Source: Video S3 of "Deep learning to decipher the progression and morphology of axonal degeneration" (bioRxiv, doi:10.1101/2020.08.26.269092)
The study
The authors grow cortical neurons from embryonic day 14 CD1 mice in a microfluidic device in which axons pass through microgrooves into a separate compartment, away from the cell bodies. They expose the axons to hemin, a product released when red blood cells break down, as a culture model of hemorrhagic stroke, and use a neural network to measure axon morphology in time-lapse images.

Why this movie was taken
It is one of a series of recordings at 0, 50, 100 and 200 µM hemin; this one is 100 µM. Left: phase-contrast image of living, unlabelled axons. Right: the network's segmentation of the same field, with each pixel assigned to background (black), axon (dark grey), axonal swelling (intermediate grey) or axonal fragment (light grey). The greys are computed classes, not fluorescence. Frames are 30 min apart; the printed clock runs from 1.5 to 24 hours, and recording began about 1 h after hemin was added. Scale bar 50 µm.

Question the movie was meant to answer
Does the appearance of the axons change over a day in 100 µM hemin, and if so how, when and where, and does the area in each class change?

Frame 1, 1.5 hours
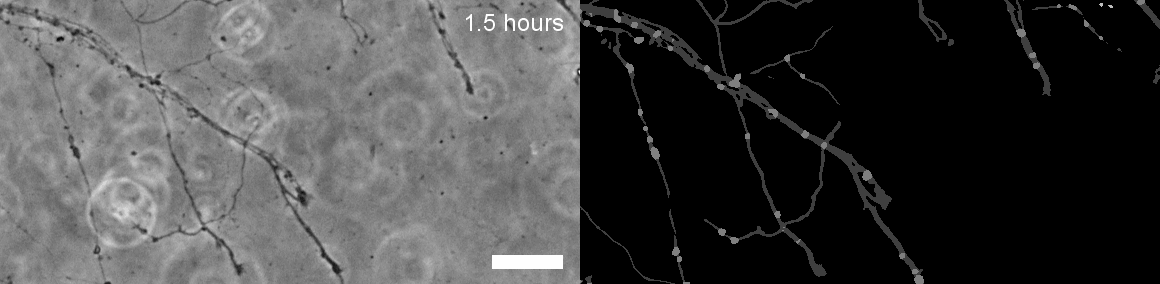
These are the distal axons of embryonic cortical neurons, separated by the microgrooves from their cell bodies, which lie outside this field. Each axon is a thin tube of cytoplasm supported by microtubules, spaced actin rings and neurofilaments. Motors carry mitochondria and vesicles along it, and local ATP powers the ion pumps that control its volume. Growing axons bundle with one another and extend from growth cones at their tips. Hemin, an iron-containing porphyrin from broken-down haemoglobin, can enter membranes and drive lipid peroxidation. In other injury models, oxidative stress, calcium entry and stalled transport make axons bead and then break up. Here hemin is applied to the axons, so the film asks how they respond locally.

At this first time point most of the arbor is still continuous: a thick fascicle crosses the field, giving off thin branches that can be traced without a break. Swellings already dot the fascicle and beads line the slender axon to its left, but the shafts between them are intact. These may be normal varicosities, cargo clusters, crossings or early injury; one frame cannot separate them. Axon is by far the largest class, and fragments are confined to a few specks along one thin process near the top edge, so widespread breakdown has not begun.

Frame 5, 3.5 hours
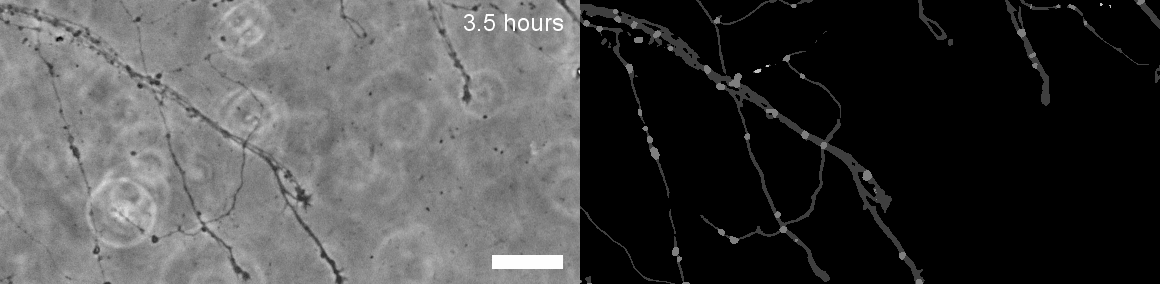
The axons are holding their continuity about 4.5 hours into hemin, but one thin branch is storing material or water near its far end. A small swelling where this branch bends, beyond its crossing with the middle axon, grows into a larger, rounder bulb, mostly by 3 hours, while the shaft between it and the crossing remains thin and unbroken. The branch continues past the bulb to a second bead under a halo, so this is a swelling along the shaft and not its growth cone. A local swelling like this could come from cargo arriving faster than it is carried back, or from weakened ion pumping letting water in, and phase contrast cannot tell these apart.

Other axons are still growing. The upper-right tip advances about 7 µm in two hours and the middle axon's tip about 5 µm, so they can still assemble cytoskeleton and add membrane.

Fragment pixels appear at 3.5 hours on a faint process beside the fascicle, but that process was already patchily detected, and elsewhere a previously broken label now joins up. There is no convincing rise in fragmentation yet.

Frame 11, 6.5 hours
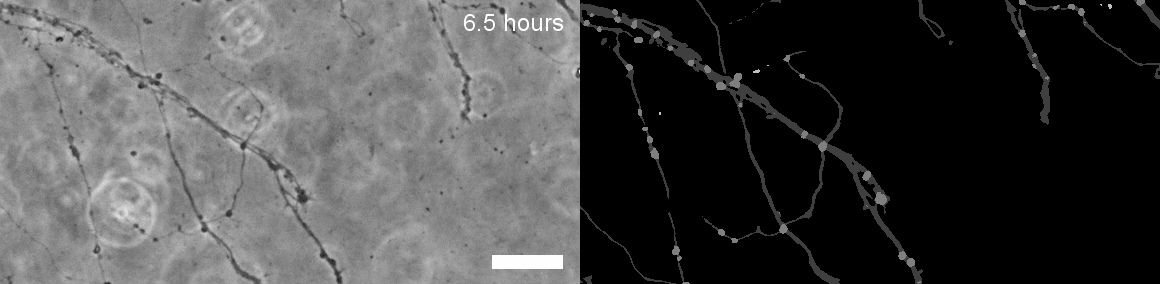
The axons are still intact and some are still growing, while a local swelling builds where one branch of the fascicle ends. That frayed, growth-cone-like ending gains swelling area step by step from about 4.5 hours and is a compact, dark bulb by 6.5 hours, as its fine projections are lost. The gradual build-up suits cargo and membrane piling up as the cone collapses, though slow water entry remains possible.

Elsewhere swellings come and go. The middle axon loses two swelling labels by 5 hours. On the thin branch that crosses it, the bulb noted earlier shrinks after 4 hours while a dark bead grows at a bend nearer the fascicle, still classed as axon. The opposite changes in one branch suggest that contents are shifting back toward the fascicle, though two independent volume changes would look the same. Some swellings are therefore reversible.

The free axon near the upper right advances a further 13 µm, slightly faster than before, and the middle axon's tip reaches the field edge. Those axons evidently still extend. Fragment pixels remain scarce, with no sustained rise.

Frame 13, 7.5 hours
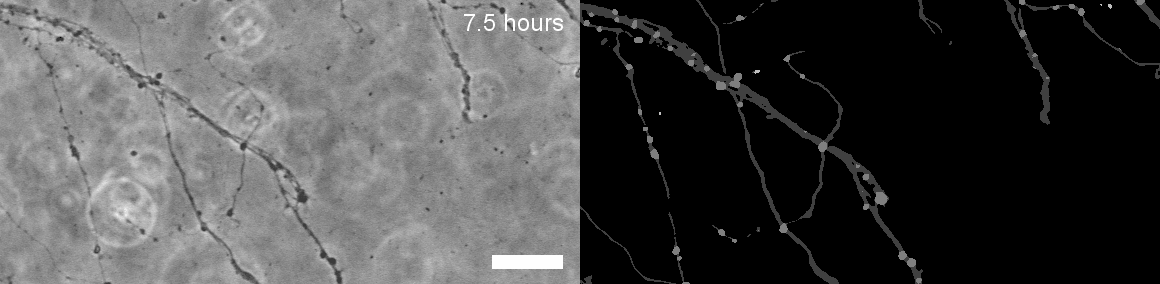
The thin branch that crosses the middle axon is starting to fail, the first lasting loss of continuity here. The link just beyond the crossing drops out by 7 hours. By 7.5 hours more of the distal thread is gone, and the stretch between the crossing and the dark bead at the bend is only dotted and hard to see in phase contrast. The beads stay in place, so cytoplasm is probably draining from the shaft into them as its microtubule support weakens, though this is a guess. A snapped branch under tension should recoil, but the bend holds its shape. The thread may therefore be thinned below detection rather than cut, or broken while still stuck to the substrate. The network calls the remnants axon and swelling, so fragment area has not risen.

Thicker axons remain continuous, and the large bulb at the fascicle's frayed end persists. The upper-right axon's tip has paused after its earlier advance.

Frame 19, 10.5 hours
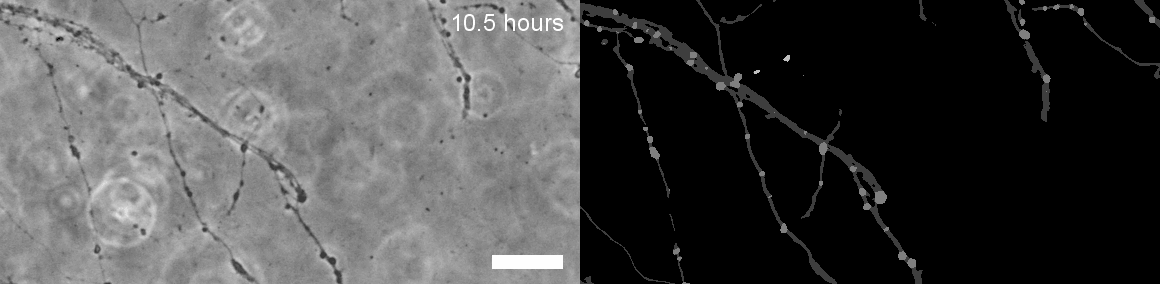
The thin branch is now failing at both ends, and its breakdown is local and stepwise. The link between the middle axon and the dark bead at the bend is gone by 8 hours, and the distal remnants lose their label by 10 hours although some beads stay visible. A thin loop on the other side of the fascicle, possibly part of the same neurite, loses its outer limb between 9.5 and 10.5 hours. Its inner limb, joining the fascicle, is still there in phase contrast, so the failure has reached only the far part.

The stretch below the fascicle survives. Its end bead tapers while new swellings form farther back, so cytoplasm may be shifting back from the broken end. The stump does not recoil, probably because it still adheres to the substrate.

The middle axon remains continuous, but a swelling that leaves the crossing at about 8 hours creeps some 13 µm toward the fascicle, so its contents have begun to move back too. The upper-right axon gains lasting swellings. Thin processes probably fail first because they hold fewer microtubules. Fragment label gains only a speck, so lost axon mostly becomes background and fragment area understates the loss.

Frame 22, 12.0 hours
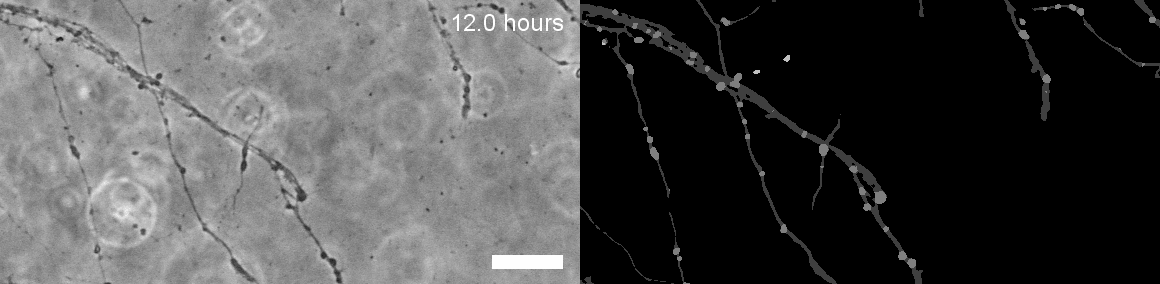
The broken stump below the fascicle is now pulling itself straight and shifting its contents toward the parent bundle. Its bent lower end straightens, and its dark bulge travels roughly 20 µm up the shaft, mostly after 11 hours, leaving a thin tail behind. Probably adhesions let go, so actomyosin tension straightens the process while cytoplasm moves back with the bulge; retrograde cargo movement could also contribute. This weakens the earlier view that the stump stays stuck and does not recoil: the response is delayed and slow, unlike the snap of a freshly cut, taut axon. The network largely labels the moving bulge as axon, so swelling area misses part of it.

The middle axon, which is not visibly broken, does the same. Its creeping swelling covers a further 17 µm or so toward the fascicle and joins another bead by 11.5 hours. A cut end is therefore not needed for this backward movement.

The very thin process in the lower-left corner becomes a dashed label from 11 hours, which may mean thinning or just faint contrast. The slender left axon keeps its large swellings joined by visible shafts. Fragment area barely rises, so damage remains confined to thin branches.

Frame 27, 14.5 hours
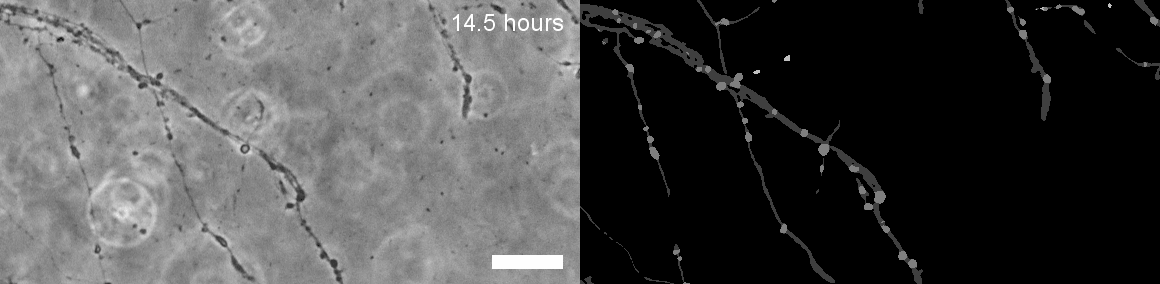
The middle axon is now moving its contents in both directions. A dark swelling runs about 24 µm toward the fascicle between 12 and 13 hours, then stalls beside other beads. Farther out, the swelling near the field edge empties as a pale-centred body builds up at the crossing by 13.5 to 14 hours. By 14.5 hours that body has moved about 15 µm back outward and the distal swelling has reformed. One-way retraction cannot explain this. Cytoplasm squeezed back and forth along a narrowed tube would fit, as would large cargo clusters or vacuoles reversing direction. Many swellings are therefore mobile, not fixed plugs, and the shaft between them is thin and finely beaded but continuous.

The broken stump's bulge reaches the fascicle by 12.5 hours and rounds into a pale-centred body that persists. Water entry or vacuole formation after failed volume control would look like this. Its emptied tail fades to dotted remnants.

Loss is spreading among thin axons: the upper-right process loses a stretch of label from 14 hours, though the clock text covers part of it, and the left axon's gap widens partly under a halo. Swelling area is now about 17% above its starting value, while fragment label gains only a speck or two.

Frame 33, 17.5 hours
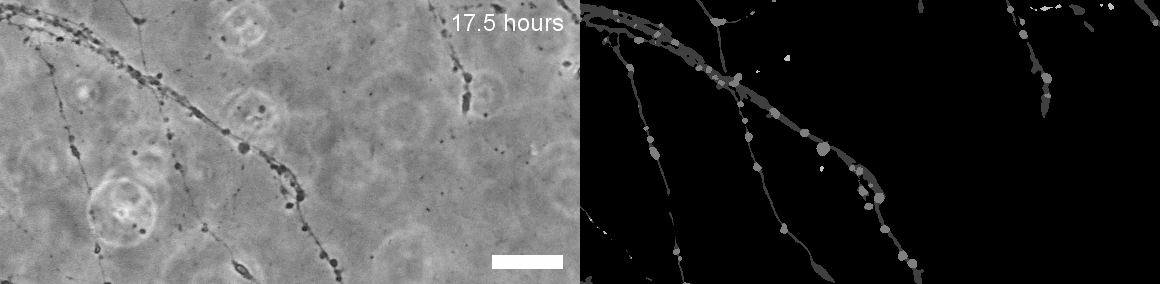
The thinnest processes are now being lost outright, while thicker axons bead but survive. The fine process at the right edge loses its shaft between 15 and 16 hours and leaves a single bead. The inner limb of the loop beside the fascicle collapses into a round bead by 15.5 hours. Surviving pieces of the thin process along the top edge, the lower-left thread and the stump's old tail increasingly register as fragments. Fragment area roughly doubles from 14.5 hours to 2% of labelled area, the first lasting gain, though most lost membrane still becomes background.

In the middle axon, the outward-moving body joins the distal swelling at 15 hours to form a spindle near the field edge. Movement along this axon then nearly stops. Its distal shaft is still labelled continuous, but is nearly dotted in phase contrast. The upper-right axon forms a second swelling near its tip by 16 hours as the shaft behind narrows and its label breaks, which fits contents collecting into beads and leaving weak necks.

The fascicle's pale-centred body turns solidly dark by 16 hours, so its vacuole may have collapsed or filled; a focus shift is possible. The left axon's label gap narrows again without closing, so much of its widening was detection loss.

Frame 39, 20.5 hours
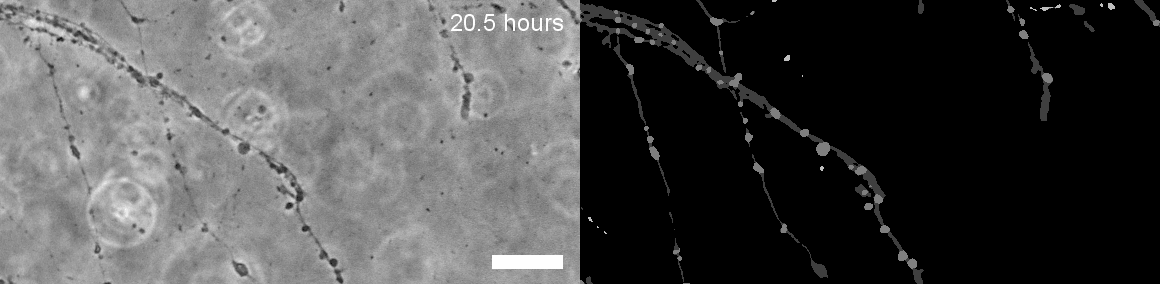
The middle axon has stopped moving its contents, and weak links between its beads are now giving way. Its beads hold almost the same positions for three hours, unlike the mobile bulges seen up to about 15 hours. Exhausted ATP, lost microtubule tracks or fully drained shafts could each explain this, and phase contrast cannot choose between them. The fascicle behaves differently: the swellings along its upper part keep shifting over short distances, so stillness is not general.

The middle axon's shaft just below the fascicle loses its label between beads from 19 hours, and the gaps widen stepwise to 20.5 hours. The beads do not recoil, so the necks have probably thinned below detection, or broken while their beads stay attached to the substrate. The distal shaft remains labelled, and its spindle loses the tail toward the field edge and rounds into a more compact bulb. The upper-right axon's tip swells into a pale, rounded end by 20.5 hours, consistent with water entry or vacuole formation.

Swelling area peaks at 18 hours, about 30% above its start, and then slips back. Fragment label barely changes because the lost necks become background, so it still understates the damage.

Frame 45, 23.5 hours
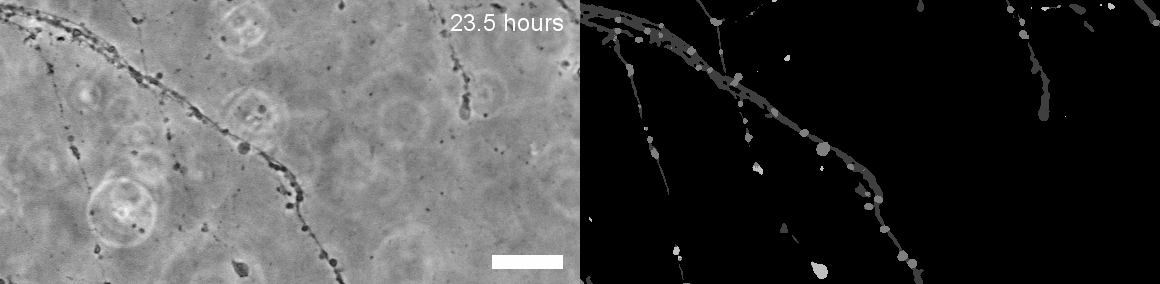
The middle axon now comes apart into isolated beads, while damage reaches the left axon and one strand of the fascicle. The middle axon's distal shaft, already dotted in phase contrast, loses most of its label by 22 hours. Its beads and bulb barely move, so the necks have probably collapsed while the beads stay stuck to the substrate; thinning below detection remains possible.

The upper fascicle and left axon show the opposite, a late burst of movement. A dark body travels about 25 µm along the fascicle's lower strand between 21 and 22 hours to the left axon's root, then edges into its shaft by 23 hours. Other dark bodies pass along that shaft. By 23.5 hours the shaft is dotted and the strand has broken into specks. Swellings elsewhere in the upper fascicle enlarge, one becoming pale-centred. Contents squeezed out as strands fail would fit, but is a guess.

The middle axon's bulb turns from axon to fragment class over 22 to 22.5 hours, joined by the left axon's lower bead, which lifts fragment area sharply because existing swellings lose their connections. A bead nearer the fascicle is relabelled at 23.5 hours without a matching change in phase contrast. In the upper-right axon, the swelling behind the pale tip shrinks by 23 hours.

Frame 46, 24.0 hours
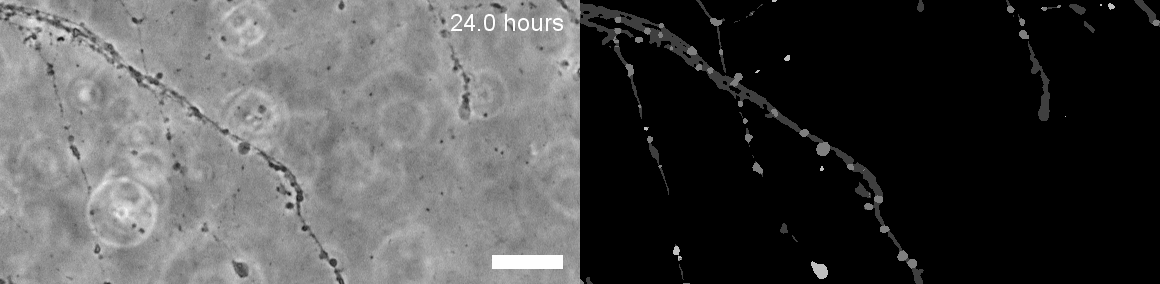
The middle and upper-right axons end the recording static: no bead, tip or shaft in them visibly moves in this last half hour, so the stranded beads probably remain attached to the substrate. The upper fascicle is still remodelling, as its pale-centred swelling changes outline and a neighbouring swelling shifts, so some of its axons can still change volume or move contents.

The middle axon's bead nearer the fascicle returns from fragment to swelling class without an evident change in phase contrast, so its switch at 23.5 hours was classification flicker. The bulb beyond it stays classed as fragment and cut off. On the left axon, a swelling is relabelled axon while the bead itself persists.

About 25 hours into hemin, thin single axons have beaded, shuttled contents along their shafts, lost their necks and in places disappeared. The fascicle persists as a bundle although one strand has broken, perhaps because its many axons support or mask one another. Axon area is down by about a third, mostly in thin branches, while the upper fascicle's is unchanged. Swelling area is back near its start, and fragments make up about 5% of labelled area. This field alone cannot attribute the loss to hemin.

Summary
Distal axons depend on microtubule tracks, motor transport, local ATP and ion pumping to keep their thin shafts open and their volume steady. At 1.5 hours the arbor was mostly continuous, although swellings were already present. Through 6.5 hours swellings came and went, and two axons still advanced, one by about 20 µm, so growth and volume control were not yet lost. From 7 to 10.5 hours the thin branch crossing the middle axon lost its distal links stepwise, and the outer limb of the loop beyond the fascicle followed. Between 8 and 13 hours a swelling in the middle axon moved about 50 µm toward the fascicle, and from 11 to 12.5 hours the broken stump's bulge did the same. From 13.5 to 15 hours another body in the middle axon moved outward, so traffic ran both ways. From 15 to 17.5 hours the finest processes were lost. The middle axon's beads then stayed still; its necks faded from 19 hours and its bulb was stranded by 22.5 hours. The upper fascicle stayed active and moved most at 22 to 23.5 hours, when one of its strands broke and the left axon became dotted. Failing transport, energy supply or cytoskeleton could explain this sequence, but none was measured.

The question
Yes. Thin single axons bead, lose continuity and disappear, first around 7 to 10.5 hours (7.5-hour frame), then more widely after 15 hours (20.5 and 24.0 hours). The fascicle persists as a bundle, with one broken strand. Axon area falls steadily from about 6 hours, by 11% at 10.5 hours and 34% at 24 hours; the upper fascicle's does not fall. Swelling area is flat until about 9 hours, peaks about 30% above its start at 18 hours, then returns to within 3% of it, partly because swellings are relabelled axon or fragment. Fragment area is flat until about 14 hours, rises to 2% of labelled area by 17.5 hours, and jumps at 22.5 hours to end near 5%. Lost necks often become background, and some labels flicker, so fragment area understates loss.

In the companion 0 µM recording the axons keep extending: axon area grows more than threefold and almost no fragments appear. The 50 and 200 µM recordings lose 30% and 38% of axon area, with fragments ending near 5% and 10%. This supports an effect of hemin, but each dose is one field with a different starting density, so it is not a dose response.

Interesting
1. Swellings move along axons before their necks fail, mostly toward the fascicle (8 to 13 hours) but also outward (13.5 to 15 hours). Axons may be squeezing cytoplasm along a narrowed tube, or motors may be carrying large cargo clusters. The movement is clear; the cause is a guess. Label mitochondria, membrane and cytosol, then compare myosin II, kinesin and dynein inhibition.

2. Thin axons fail while the fascicle survives. Larger calibre or mutual support may protect axons, or intact neighbours may hide broken ones; the one strand seen to break shows that bundled axons are not immune. The difference is clear in this one field, and masking is a serious alternative. Sparsely label axons and compare single and bundled axons of matched calibre, with and without hemin.

3. The middle axon's beads stay in place after their connecting shafts disappear (19 to 24 hours), while swellings in the upper fascicle still move. The beads may be sealed, adherent remnants, or still joined by threads too thin to detect. I am confident that they persist, but not that they are severed. Bleach a cytosolic fluorescent protein in one bead to test for exchange with its neighbours, and use a membrane dye or electron microscopy to look for residual threads.

